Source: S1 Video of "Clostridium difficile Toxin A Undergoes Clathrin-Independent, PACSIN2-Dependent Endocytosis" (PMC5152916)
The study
The authors perturb host endocytic factors with RNAi and inhibitors, and image labelled toxin in cultured cells, to ask which uptake route TcdA uses. TcdA is a bacterial glucosyltransferase that acts on Rho-family GTPases inside the cell.

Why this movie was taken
It is the wildtype half of a pair testing whether caveolin1, a protein of caveolae, matters for the toxin's effect; the partner movie shows caveolin1-/- cells. Wildtype mouse embryonic fibroblasts (MEFs) were chilled at 10°C for 45 min, allowed to bind 10 nM TcdA for 45 min, then moved to an imaging plate reader at 37°C with 5% CO2. Single panel, bright field, 20x/0.45 NA objective, no fluorescent marker. One image every 15 min for 5 h; the caption says 21 frames but the file holds 23, so exact frame times are unsure. No clock or scale bar is visible in the first and last frames.

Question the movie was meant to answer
Does the morphology of wildtype MEFs change during exposure to TcdA, and if so how, when and in how many cells?

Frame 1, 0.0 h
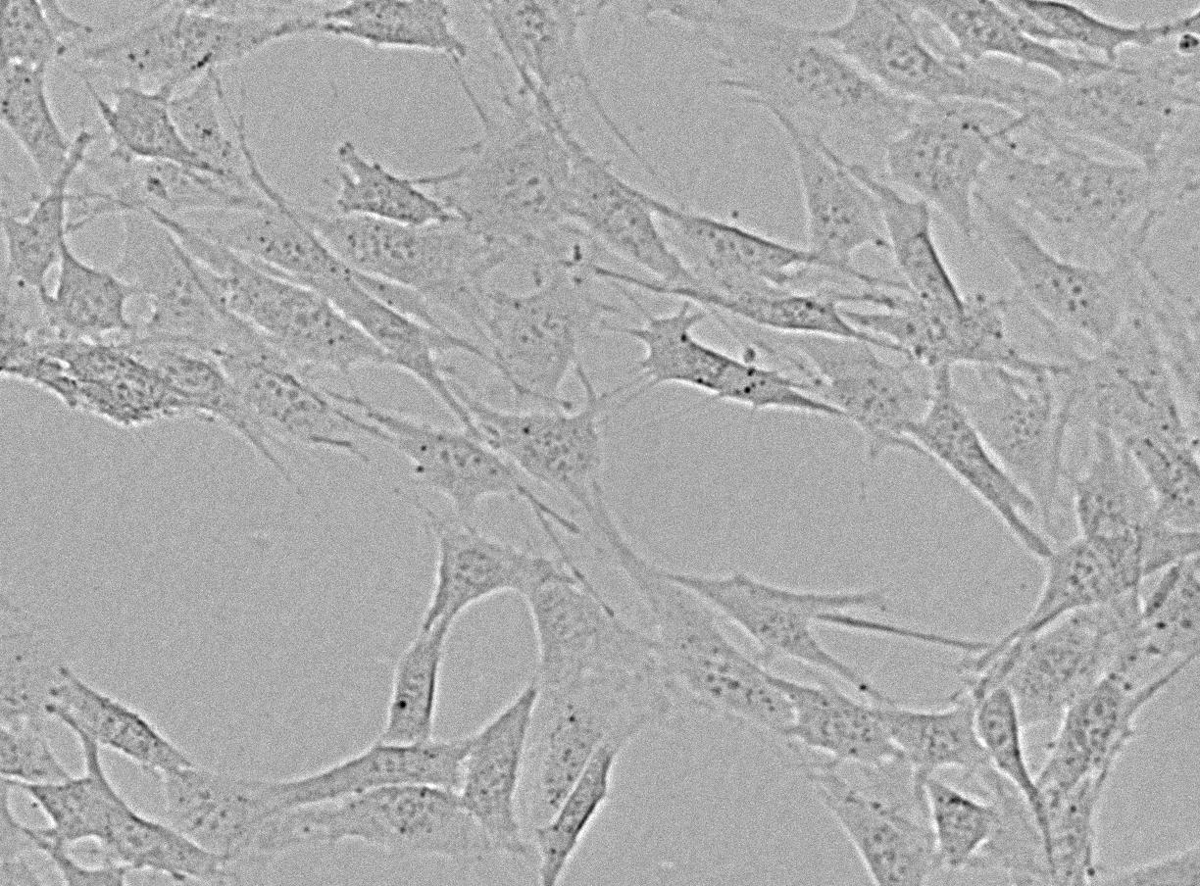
These mouse fibroblasts hold their shape through a balance that Rho-family GTPases set: Rac and Cdc42 drive actin assembly at spreading edges, while RhoA maintains contractile stress fibres and, with them, mature focal adhesions. TcdA attacks that balance. From other work, the bound toxin is endocytosed, endosomal acidification drives its translocation, and the released glucosyltransferase domain attaches glucose to the GTPases, locking them inactive. Cells then typically retract and round. Shape is therefore a delayed readout of toxin reaching the cytosol, and the paired movies ask whether caveolin1 matters for getting it there.

At the start, the toxin should be mostly still at the surface, since binding was done in the cold, where endocytosis is strongly slowed; without a label, the frame cannot confirm this. The fibroblasts look intact: nearly all are flat and spread, many spindle-shaped with long tapering processes, and they form a connected network around cell-free gaps. Around one gap, cells hold smooth, inward-curved edges between anchor points, which suggests tension borne by working actomyosin and adhesions. A few cells, such as the compact, ragged-edged one in the upper left part of the sheet, are already narrower and more contrasted, so some variation in shape precedes any visible toxin effect, though chilling may contribute.

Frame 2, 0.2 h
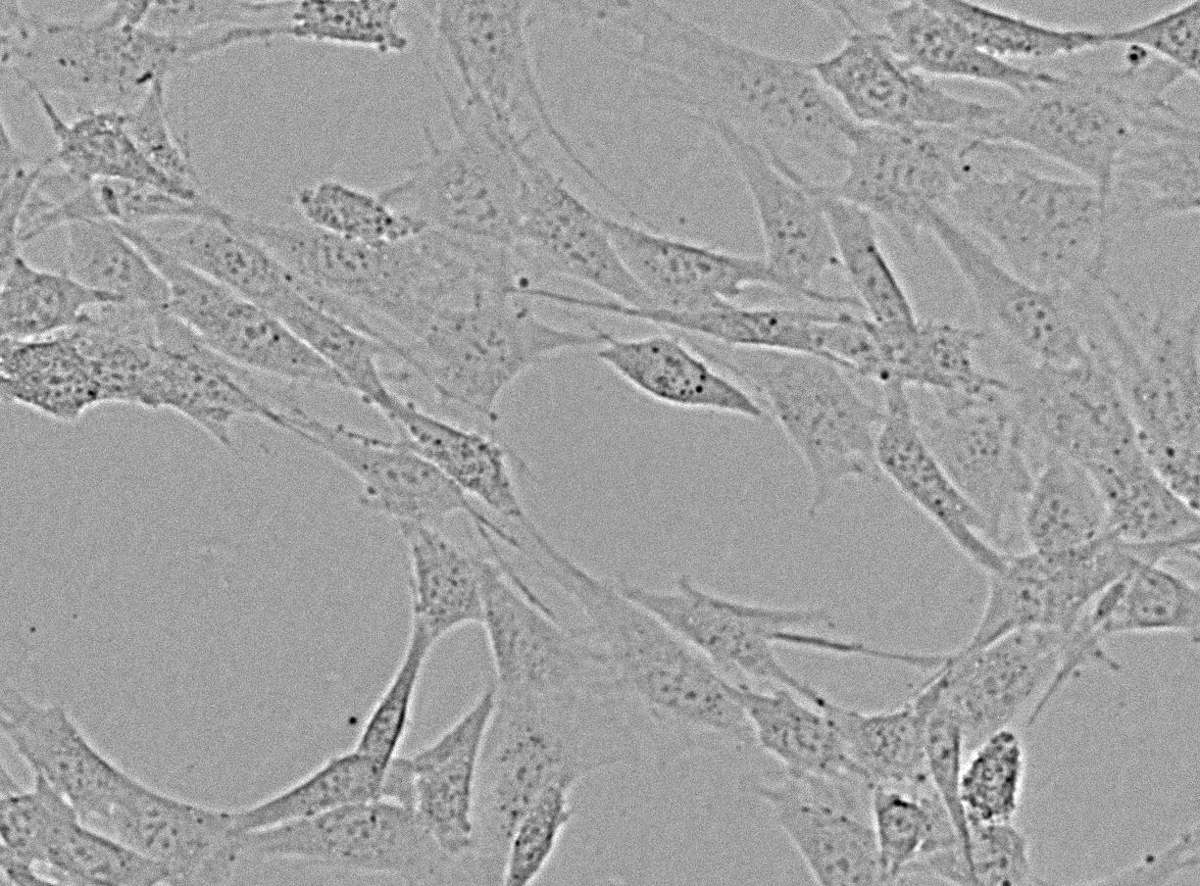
A minority of fibroblasts have begun pulling in, while most of the sheet still bears tension. At the lower right, a broad cell seems to have collapsed into a small, dense, granular body, opening cell-free space beside it. The ragged cell at upper left has lost its pointed ends and become a compact oval, and the spindle cell beside the central gap has withdrawn its forked end into a lens shape. Their higher contrast suggests that they are thickening as they lose spread area.

Elsewhere, flat cells, curved edges and the long process across the gap persist, so adhesion and contractility have not failed generally. Early Rac and RhoA inactivation could produce such retraction, but about 15 minutes is quick for uptake, translocation and glucosylation. Some toxin may have entered earlier, since 10°C slows endocytosis without necessarily stopping it; rewarming, normal motility or mitotic rounding could also contribute. Whether these cells respread, and whether neighbours follow, should help distinguish these possibilities.

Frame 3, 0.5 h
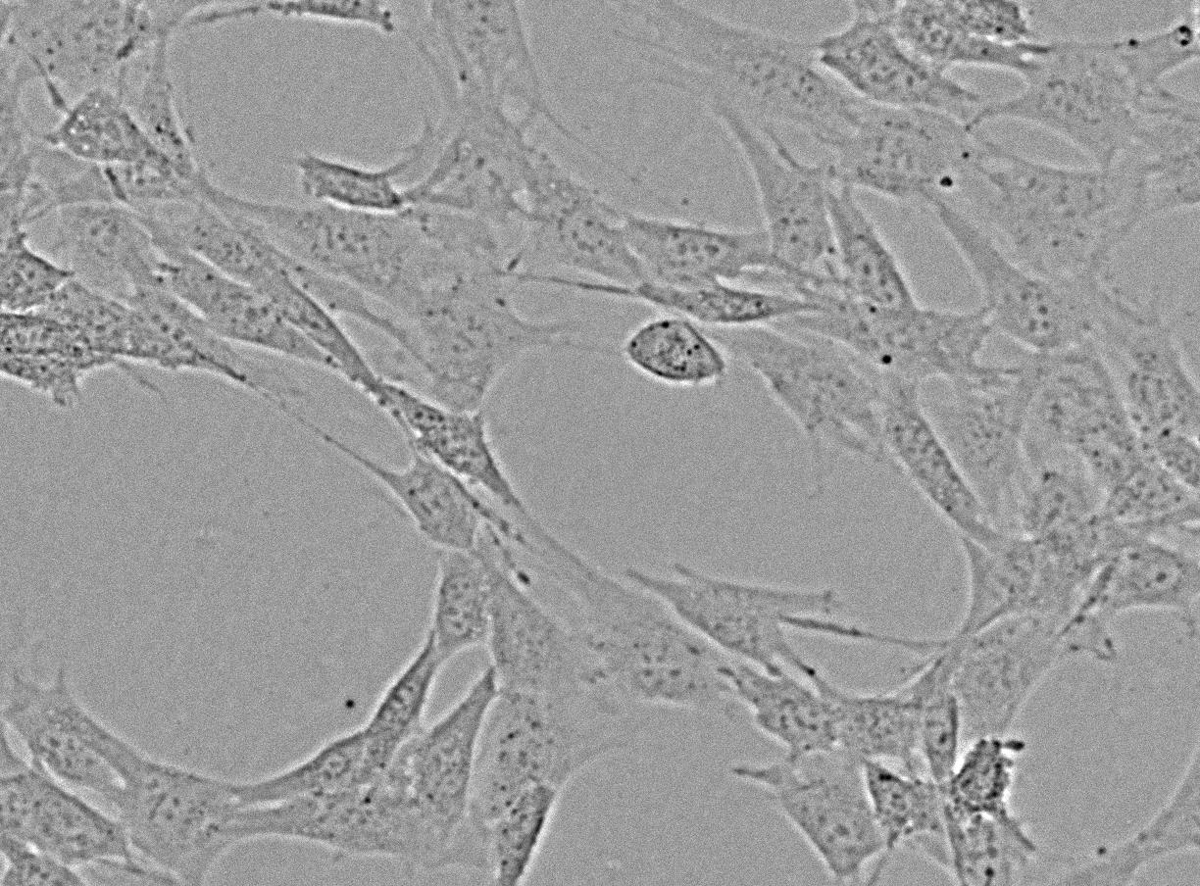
The fibroblasts are still remodelling one by one, with no shared collapse. The cell beside the central gap continues to round: it has lost its remaining pointed ends and is now a smooth, bright-rimmed oval, as expected of a thickening cell that has given up most of its adhesions. Early GTPase glucosylation or mitotic entry could both do this, and no chromosome plate is resolved to decide.

The other two early retractors weaken the toxin reading. The upper-left oval is slender again and extends an arm toward its neighbour, while the dense lower-right cell now has ragged projections, which could be renewed protrusion or retraction remnants. At least the first implies working actin assembly, so its earlier compaction was probably motility or a rewarming response.

Along the large left gap, one cell has drawn in, leaving a thin tether that still spans to its neighbour. Elsewhere curved edges and the long process persist, so most cells probably retain functional Rho signalling.

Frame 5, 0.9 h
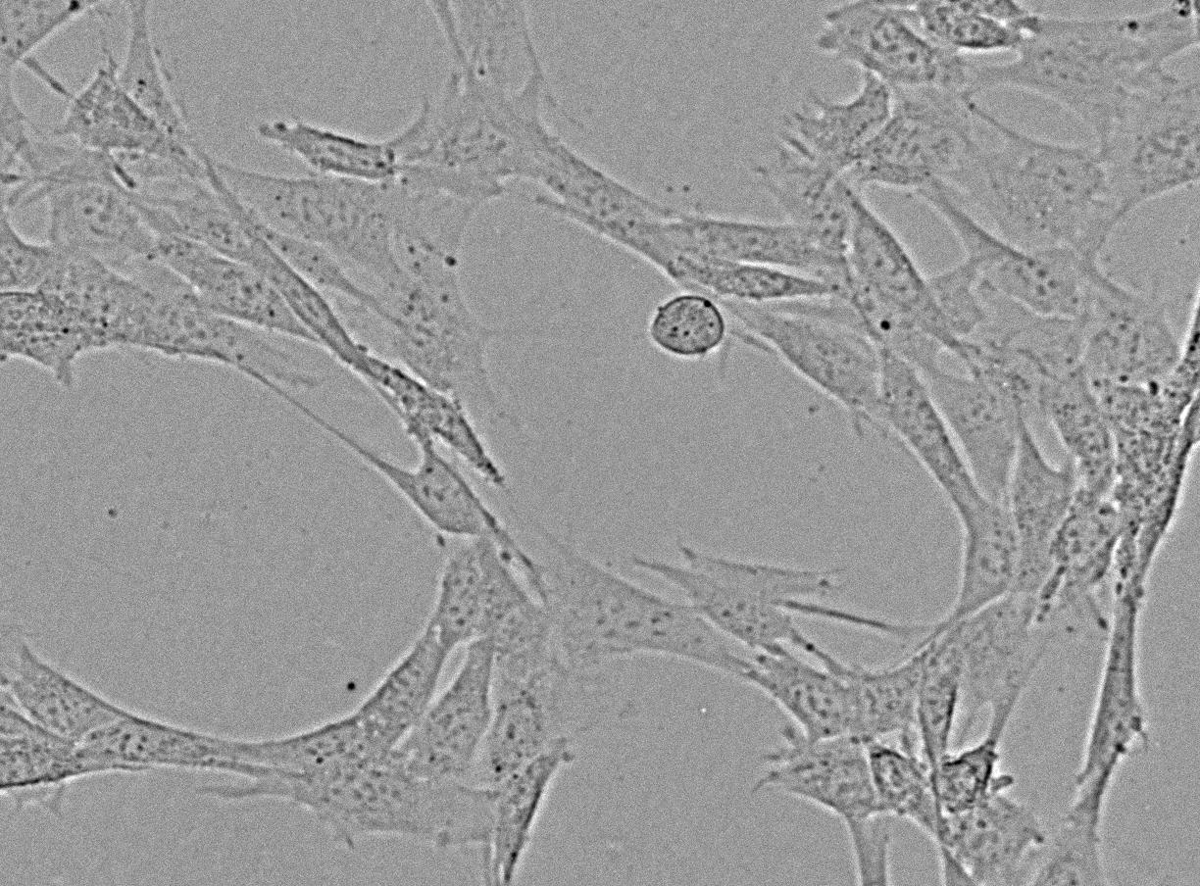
More fibroblasts are now losing their spread edges, still one cell at a time. Beside the upper gap, flat cells have withdrawn a broad lamella, mostly in the last 15 minutes, and one is left with a fringe of spikes, probably retraction fibres still attached to the substrate. The cell between the two main gaps has drawn into a narrow, dense body with a blunt tip, breaking its bridge to the cells below. Near the right border, thickened cells form a taut cord that swings inward, as if anchors failed while tension still pulled. Edge and adhesion loss with contractility remaining could reflect partial Rac/Rho inactivation, though motility and rewarming can produce the same retractions.

The oval cell is now a complete sphere; division or respreading would favour mitosis, persistence the toxin. The upper-left cell remains elongated, and most cells stay spread, so toxin action, if begun, is uneven.

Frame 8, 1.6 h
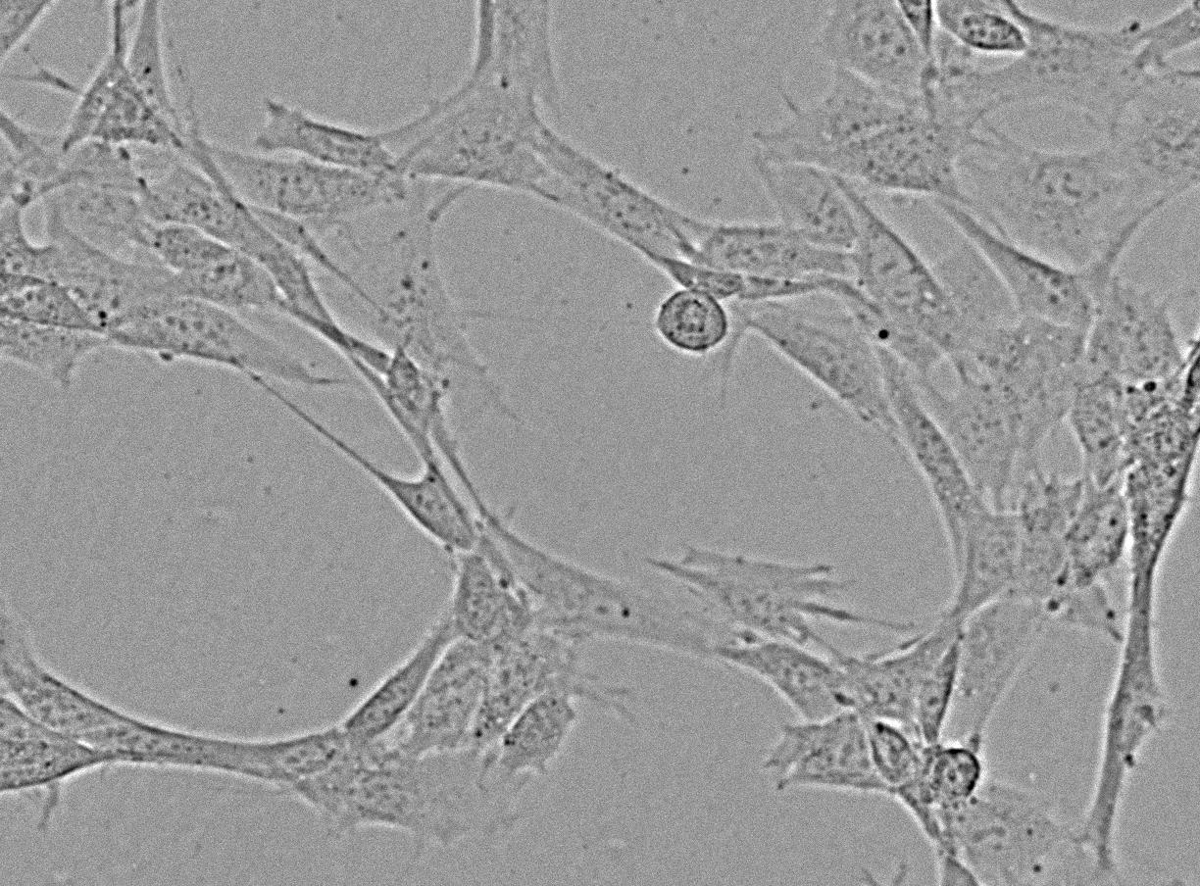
The fibroblasts now mix partial recovery with continued retraction. The upper cell that had shrunk to a spiky fringe has lost its spikes, flattened against its neighbour by 1.1 h and pushed a thin lamella back toward the gap, but the cells there regain only about a fifth of the area they gave up before 0.9 h. The dense cell between the two main gaps has drawn up its blunt end, and a thin process again connects it to the cells below. At the bottom edge, another cell extends a thin lamella. Such protrusion implies that Rac-driven actin assembly still works, at least in part, in those cells.

Other cells still retract. The flat cell left of the central gap is narrowing and leaves fine fibres at its former margin, while its upper neighbour pulls into smooth, tense arcs. The dense lower-right cell has rounded up. The sphere remains round and undivided, now with a ring-like interior that could be condensed chromosomes seen end-on, so a slow or delayed mitosis is as likely as toxin here. Most fibroblasts stay spread, so population-wide toxin action is not yet evident.

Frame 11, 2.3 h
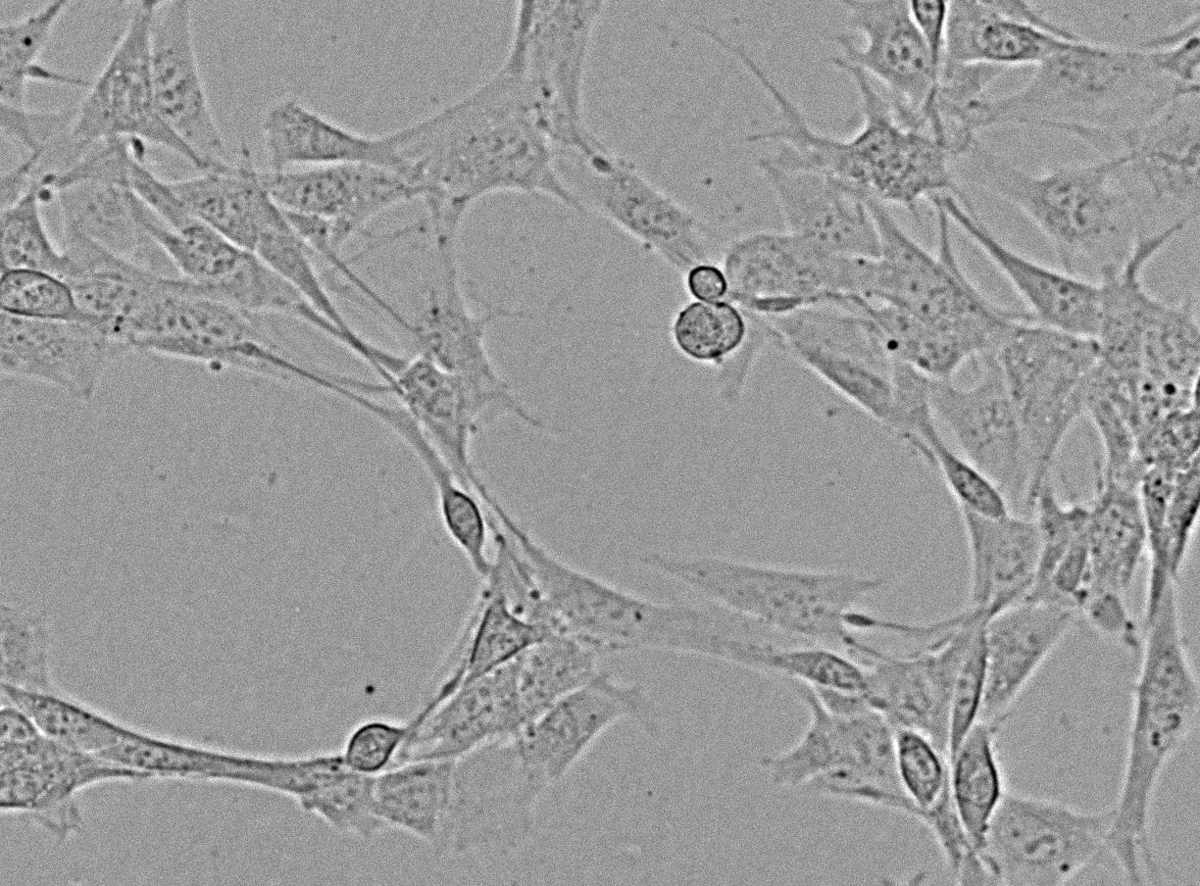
Compaction is now spreading to more fibroblasts, mostly after 1.8 h, and this is the first stretch that reads better as toxin action than as ordinary motility. The slender cell beside the sphere draws one end into a small, smooth ball. The cell bridging to the lower strand rounds up, while the one above it and another along the central gap's right edge shrink to dense lenses. The upper-right flat cell becomes a stellate body with long branched processes, and the flat cell left of the gap keeps only thin arms. In other fibroblasts, TcdA gives this shape, rounding with neurite-like processes left behind (PMC4690124), as the body withdraws and some processes stay anchored.

The sphere remains undivided and has not shrunk, so the ball beside it is not a daughter. Its inner ring is still visible at 1.8 to 2.0 h, which keeps a prolonged mitosis open. The dense lower-right cell has lengthened again and the spiky cell below the gap has filled in its fringe, so probably the GTPases are inactivated at different times in different cells.

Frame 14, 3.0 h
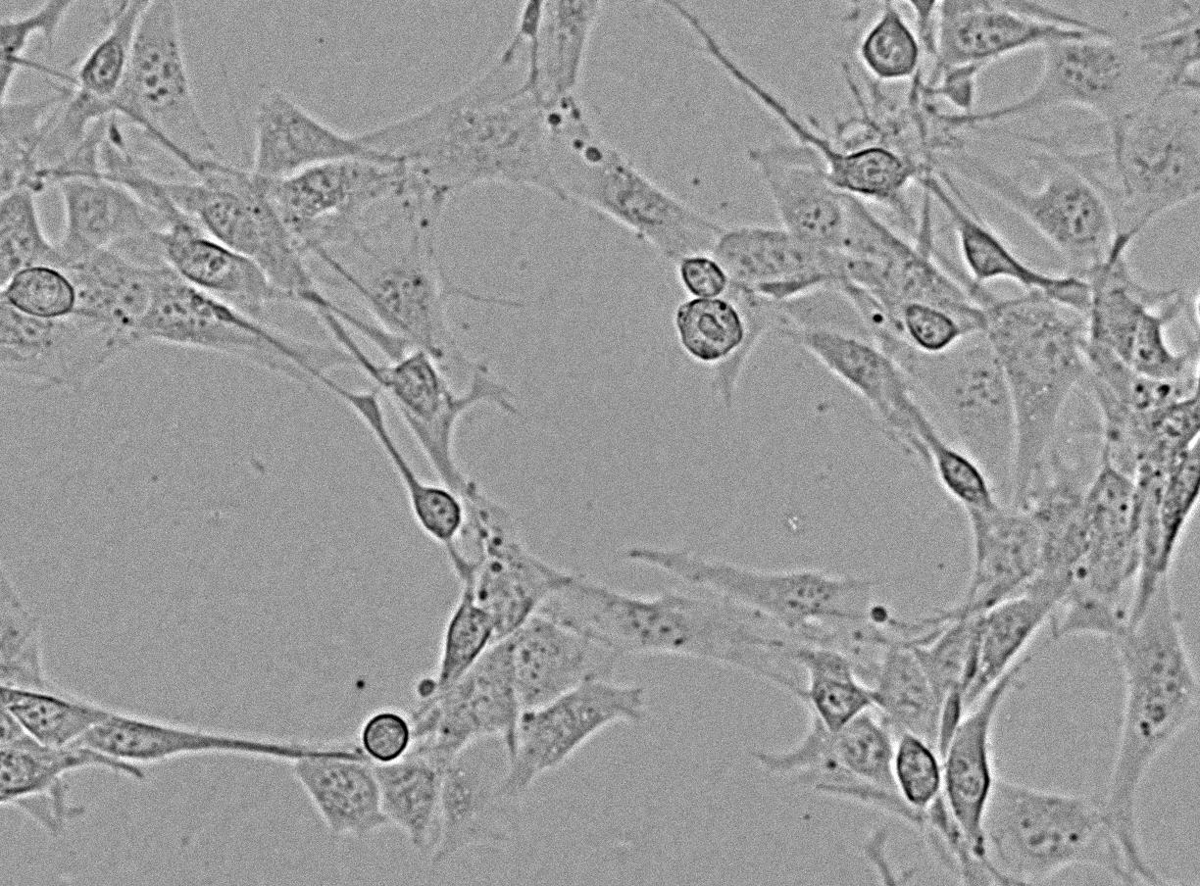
Fibroblasts are now recruited into rounding faster than they recover, which strengthens the toxin reading from 2.3 h. The bridging cell on the lower strand lost its last tapered link by about 2.5 h and has stayed a smooth sphere; the neighbouring strand has thinned to a taut cord ending beside it. The small ball and the dense lens at the central gap's right edge also remain compact, and a cell near the left border has become a large, smooth oval.

New cells join quickly: a dense oval contracts at the edge of the flat cells right of the gap within the last 15 minutes, while a top-edge cell rounds above branched remnants. The stellate cell's body condenses but keeps one long, anchored process. Falling Rac and Rho activity probably lets spread margins collapse before the last adhesions release. Staggered onset may reflect differing toxin dose or uptake.

The large sphere is still undivided after about two hours, but a compact ring stands out in its middle at 2.5 and 3.0 h. That resembles a ring of chromosomes seen end-on, so a stalled mitosis now explains it better than toxin rounding. Many flat cells, including the one below the gap, remain spread, so rounding affects a growing minority.

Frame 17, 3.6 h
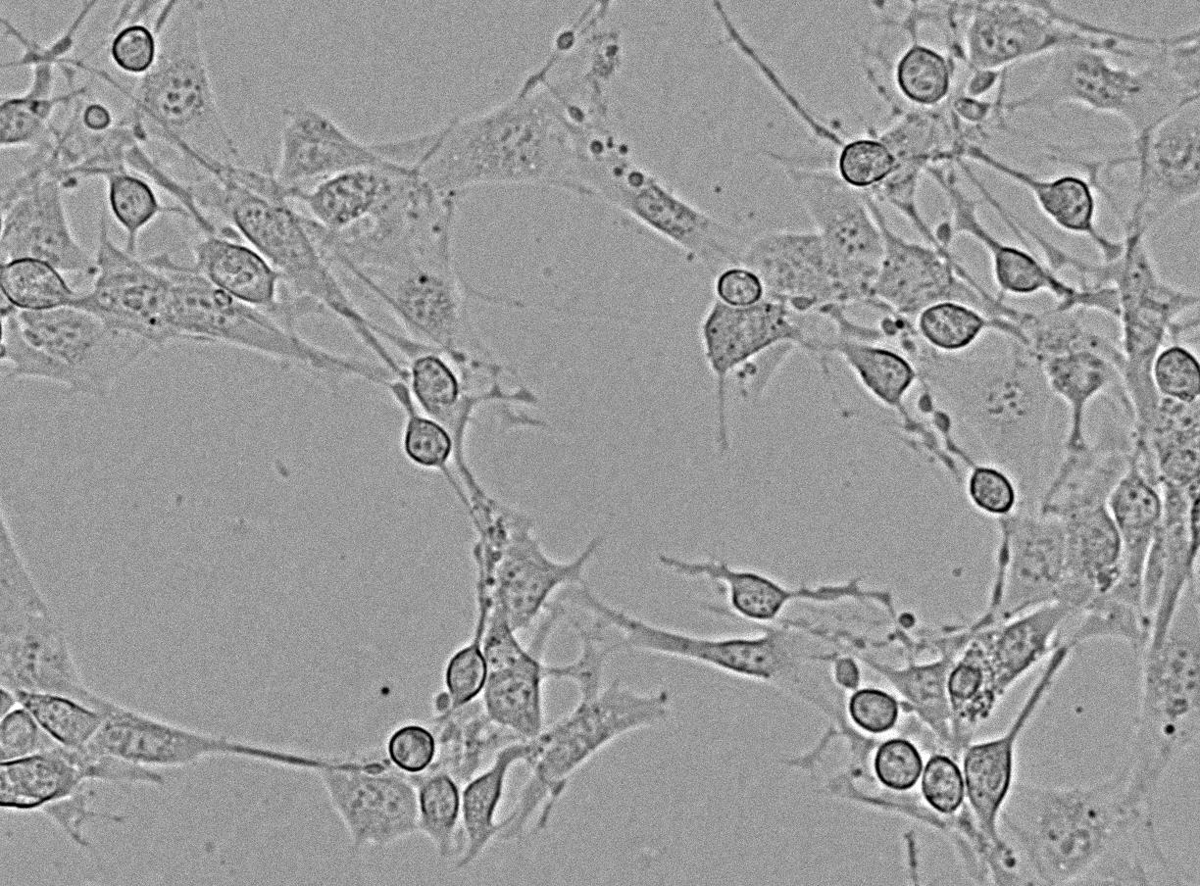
Rounding now sweeps through many fibroblasts within the same half hour, the strongest evidence yet for toxin action. At the lower right, three neighbouring bodies become smooth ovals or spheres. The flat cell below the central gap collapses mostly between 3.2 and 3.4 h into a compact body with branched arms, and similar bodies appear in the upper-left and upper-right groups. Their retained arms suggest that spread margins fail before the last adhesions, as expected if Rho-family GTPases are being inactivated. Beads along the tethers at the gap's right edge probably reflect thin processes pearling as their actin support weakens.

The large sphere loses its inner ring and at 3.2 h is stretched into two lobes with a notch between them; by 3.4 h the notch is fading, and by 3.6 h it is one flat cell with a tail. This looks like a division that began to furrow and then failed. The contractile ring assembles in response to active RhoA (PMC5627578), so toxin could be the reason, though no chromosome or RhoA marker shows it.

A narrow, dark spindle cell at the lower right collapses between 3.2 and 3.4 h into a dense body ringed by granules and blebs, probably a dying cell, lying against a larger neighbour that stays intact. Other cells remain flat, so the response is widespread but incomplete.

